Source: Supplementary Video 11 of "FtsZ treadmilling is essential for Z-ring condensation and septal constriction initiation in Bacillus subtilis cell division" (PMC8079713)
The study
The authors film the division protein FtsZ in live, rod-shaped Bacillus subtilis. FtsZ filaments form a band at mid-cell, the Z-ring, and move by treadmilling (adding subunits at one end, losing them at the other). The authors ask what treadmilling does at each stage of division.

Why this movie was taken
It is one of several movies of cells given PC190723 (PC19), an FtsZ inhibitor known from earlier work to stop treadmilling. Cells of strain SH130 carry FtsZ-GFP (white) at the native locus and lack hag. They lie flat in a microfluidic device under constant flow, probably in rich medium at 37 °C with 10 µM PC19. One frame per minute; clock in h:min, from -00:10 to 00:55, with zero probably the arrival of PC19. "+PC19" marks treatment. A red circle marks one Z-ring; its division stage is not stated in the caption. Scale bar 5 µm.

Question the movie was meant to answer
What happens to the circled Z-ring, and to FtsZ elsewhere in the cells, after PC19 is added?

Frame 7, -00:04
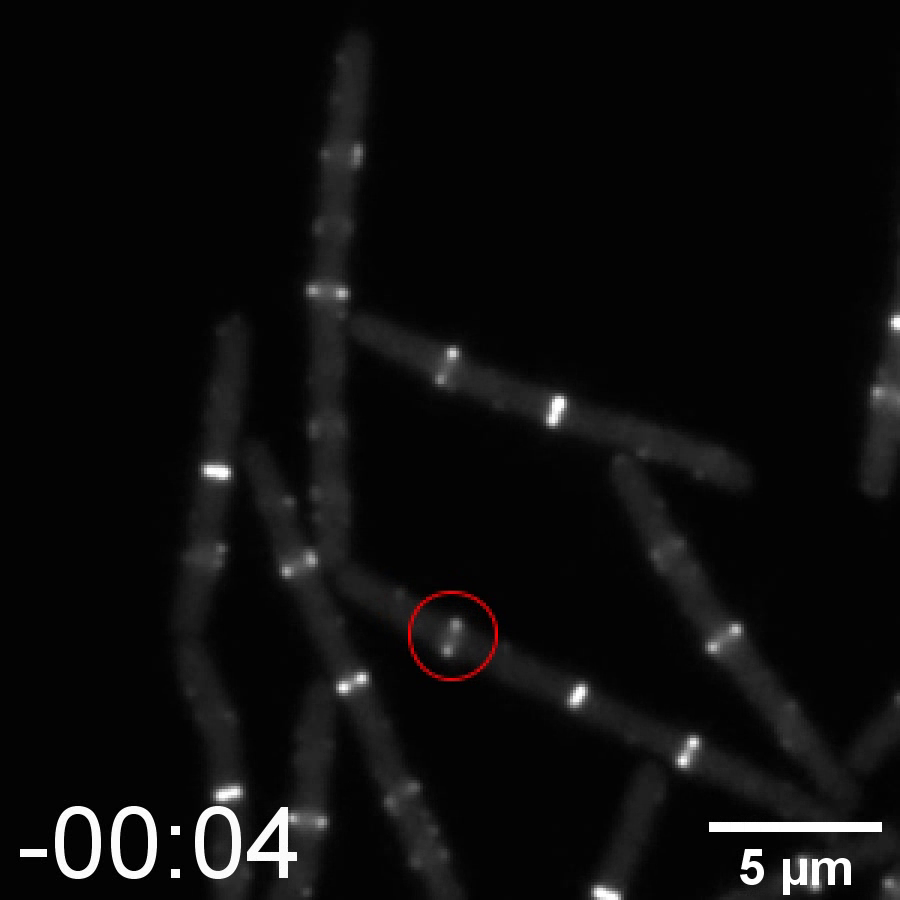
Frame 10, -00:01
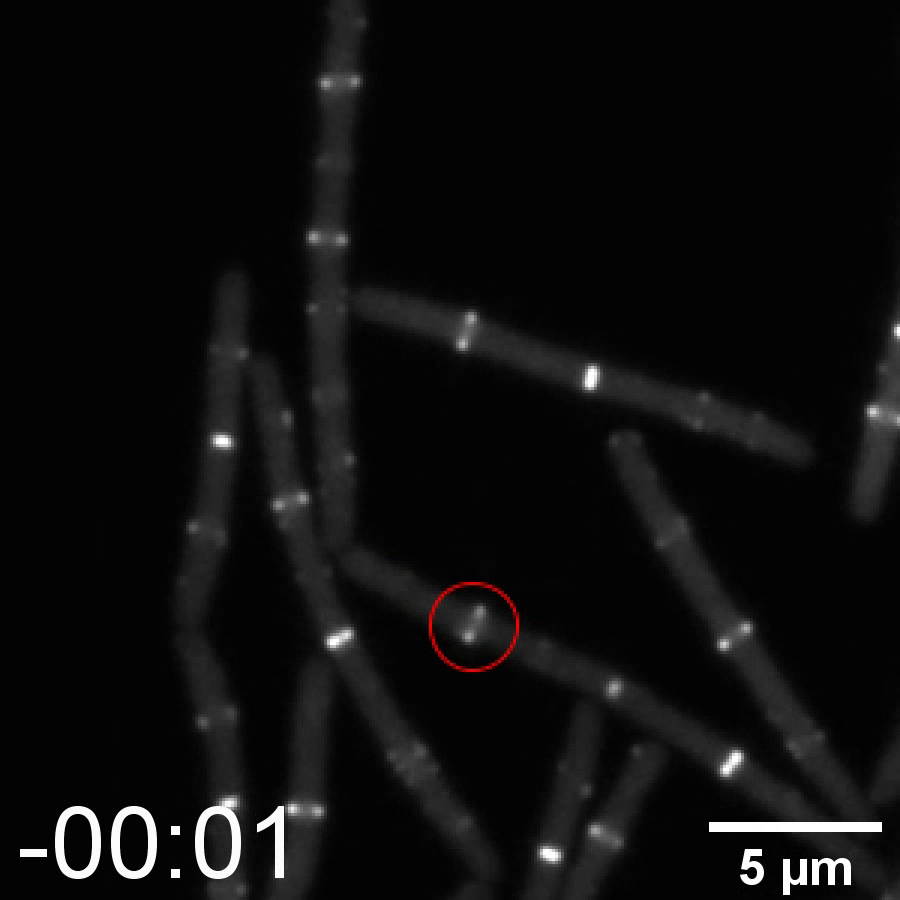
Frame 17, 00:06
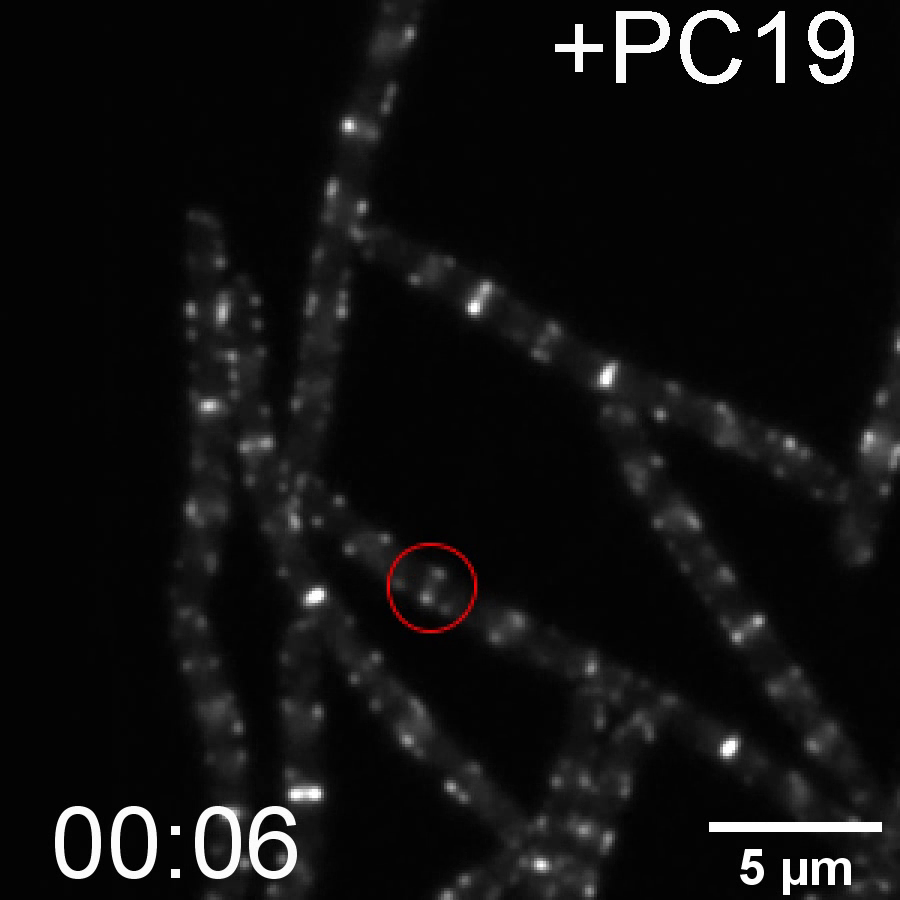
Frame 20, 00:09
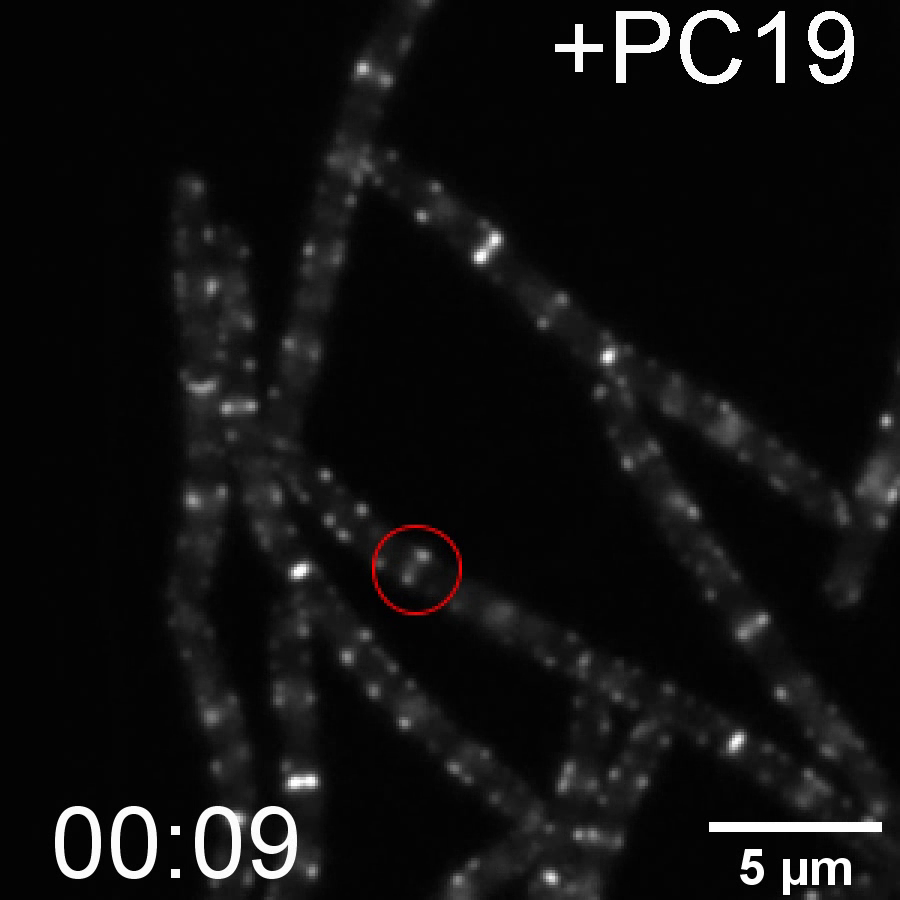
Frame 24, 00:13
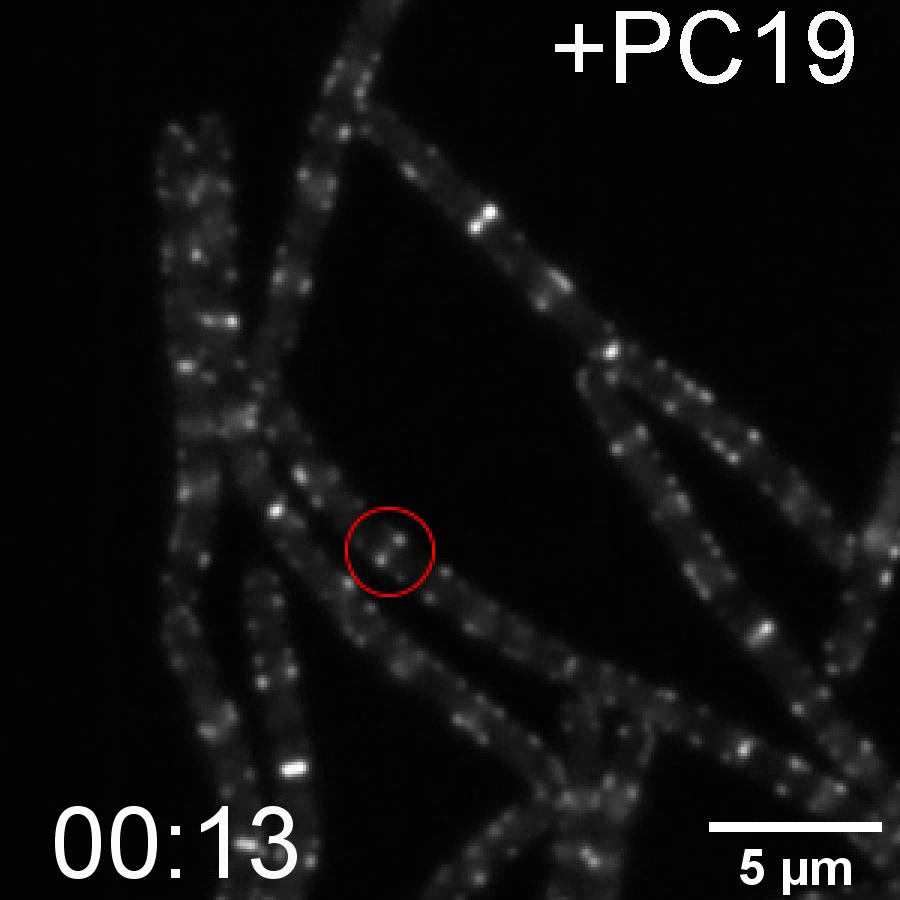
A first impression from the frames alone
FtsZ moves in opposite directions at two full-width rings after PC19: the older gains, the younger loses. Seen: by 00:06 the circled ring loses about 40% of its FtsZ-GFP, while the upper-right ring, also still full-width, gains about half as much again. Meanwhile the diffuse pool falls and foci appear. If PC19 simply froze polymers, both rings should hold their content. Inference: mature rings may capture drug-stabilised filaments through more bundling or membrane-anchoring proteins, while young rings still lose subunits. Width at drug arrival therefore does not predict the response, but the sign of the early FtsZ change may. The known need for treadmilling in early condensation does not by itself explain why a mature ring gains.

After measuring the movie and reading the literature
Two division rings diverge after treadmilling is stopped
After a drug stopped FtsZ movement, one full-width bacterial division ring lost about 40% of its FtsZ for several minutes while another gained about 40%, but across twelve rings neither age nor this early change explained what the rings did later.

Two tests that the claim most needs cannot be run: a mock media switch on flat cells, and PBP2B level in these rings. A third, whether the early FtsZ change predicts later narrowing, was run and came out against it (Spearman -0.20, p=0.58, n=10).

What is seen: PC190723 stops FtsZ treadmilling, and within minutes foci appear and cytoplasmic signal falls. The circled full-width ring falls from 507 (frames 6-9) to 284 (frames 15-18), -44%. The upper ring rises from 556 to 790, +42%. Both exceed the 6-12% frame noise. Cautions: the upper ring's uncorrected disc sum is flat early, so its gain rests on subtracting a falling cytoplasm. The circled ring's loss is temporary, about 400 by frames 20-25. The zero-time frame is a bad baseline: ring signal dips in 20 of 21 tracks; a sharpness check did not show blur, so the reason is open.

Across twelve full-width rings in Videos 10-12, seven rose and five fell, but only two fell by more than 30%, and one of those is tilted in its aperture. Videos 11 and 12 are crops of one experiment.

Age does not explain this: early change is unrelated to intensity ten minutes before drug (Spearman -0.01) or just before it (0.15). Video 12's blue-circled ring began as faint as the circled ring and rose. Bundling and anchoring proteins are untested.

Nor does a gain need drug capture. Twelve of twelve rings chosen in these fields rose before drug, by 14-157%, and the paper reports that mature rings gain intensity. Falls in 5 of 12 after drug against 0 of 12 before (p=0.037) hint at a drug-associated loss, but the rings were chosen for being visible at drug arrival, which biases that comparison. The best reading, about even odds, is that some mature rings continue their normal course while others stall and a few transiently lose FtsZ to foci. That step is inference.

The source paper already shows the contrast: Fig. 3a has a mature non-constricting ring dimming and a mature constricting one brightening at 5 min, and Supp. Fig. 15a shows it with a second inhibitor. It does not measure intensity over time in what I read. The nearest other paper, on ADEP depletion of FtsZ, finds early rings disintegrating, late ones finishing and intermediate ones splitting 71/29%. What is left as new is one ring's measured, reversible loss: little.

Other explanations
1. Ring age through bundling or anchoring proteins (first reader). Probability about 0.1. For: the original pair. Against: age proxy (frames 1-3 intensity) against early change, Spearman -0.01, p=0.97, n=12; frames 6-9 intensity 0.15, p=0.63. Video 12's blue-circled ring started as faint as the circled ring (209 vs 233) and gained; older '20', '28' and '31' fell. Bundling and anchoring proteins are untested.

2. Focus, tilt or local geometry. Probability about 0.2 for the circled ring's loss. For: partial recovery by frames 20-29, irregular image at frames 14-17, chain bending. Against: whole-movie outline sharpness is steady at frames 12-20, and a Fig. 3a strip dims too. A local tilt is not excluded.

3. Drug-specific capture of stabilised filaments at some rings. Probability about 0.2. For: cytoplasm falls as ring signal rises. Against: pre-drug gains are as large. Not separable without a mock switch.

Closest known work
PMC8079713 (source, opened): the divergence of mature rings is shown in strips and their split outcome is counted. Left over here: a measured size and the transience of the loss in one ring.

PMC7921118 (nearest other paper, opened): ADEP depletes the FtsZ pool in B. subtilis; early rings disintegrate (100%, N=323), late rings finish (100%, N=140), intermediate rings split 71/29% (N=178), sorted by PBP2b arrival. Same: stage-dependent ring loss when the pool falls. Differs: degradation instead of foci, imaging begins 15-20 min after addition, and no gain noted in the passages read.

PMC5045927 (opened in part): cytology of PC190723-treated B. subtilis; no single-ring time course in the passages read.

PMC10994846 (abstract only): S. aureus constriction independent of treadmilling.

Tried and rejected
- 'Sign of early change predicts closure': my first draft leaned on four gaining rings that narrowed and two losing ones that did not. Tested over all ten rings with a width measurement, it was not significant. Withdrawn.
- 'Frame 10-11 dip is defocus': sharpness proxy did not confirm it. Cause left open.
- Pre-drug range of +15 to +92% was from a partial list; including rings '20', '32' and '39' it is +14 to +157%. Three already narrowing rings fell before drug (-10, -12, -28%); they are not full-width.
- Automatic tracking of the circled ring slid sideways at frames 14-17; replaced by circle centres, same size of loss.
- Blue-circled ring's +87% is inflated by neighbours' signal in its early flank; its raw disc rises only about 10%.
- Video 13 and three Video 10 rings: tracks jumped, nascent or lost; excluded.
- Ring '20' tilts in its aperture, so its -31% is uncertain. If so, only the circled ring is a secure large loss (1 of 12).

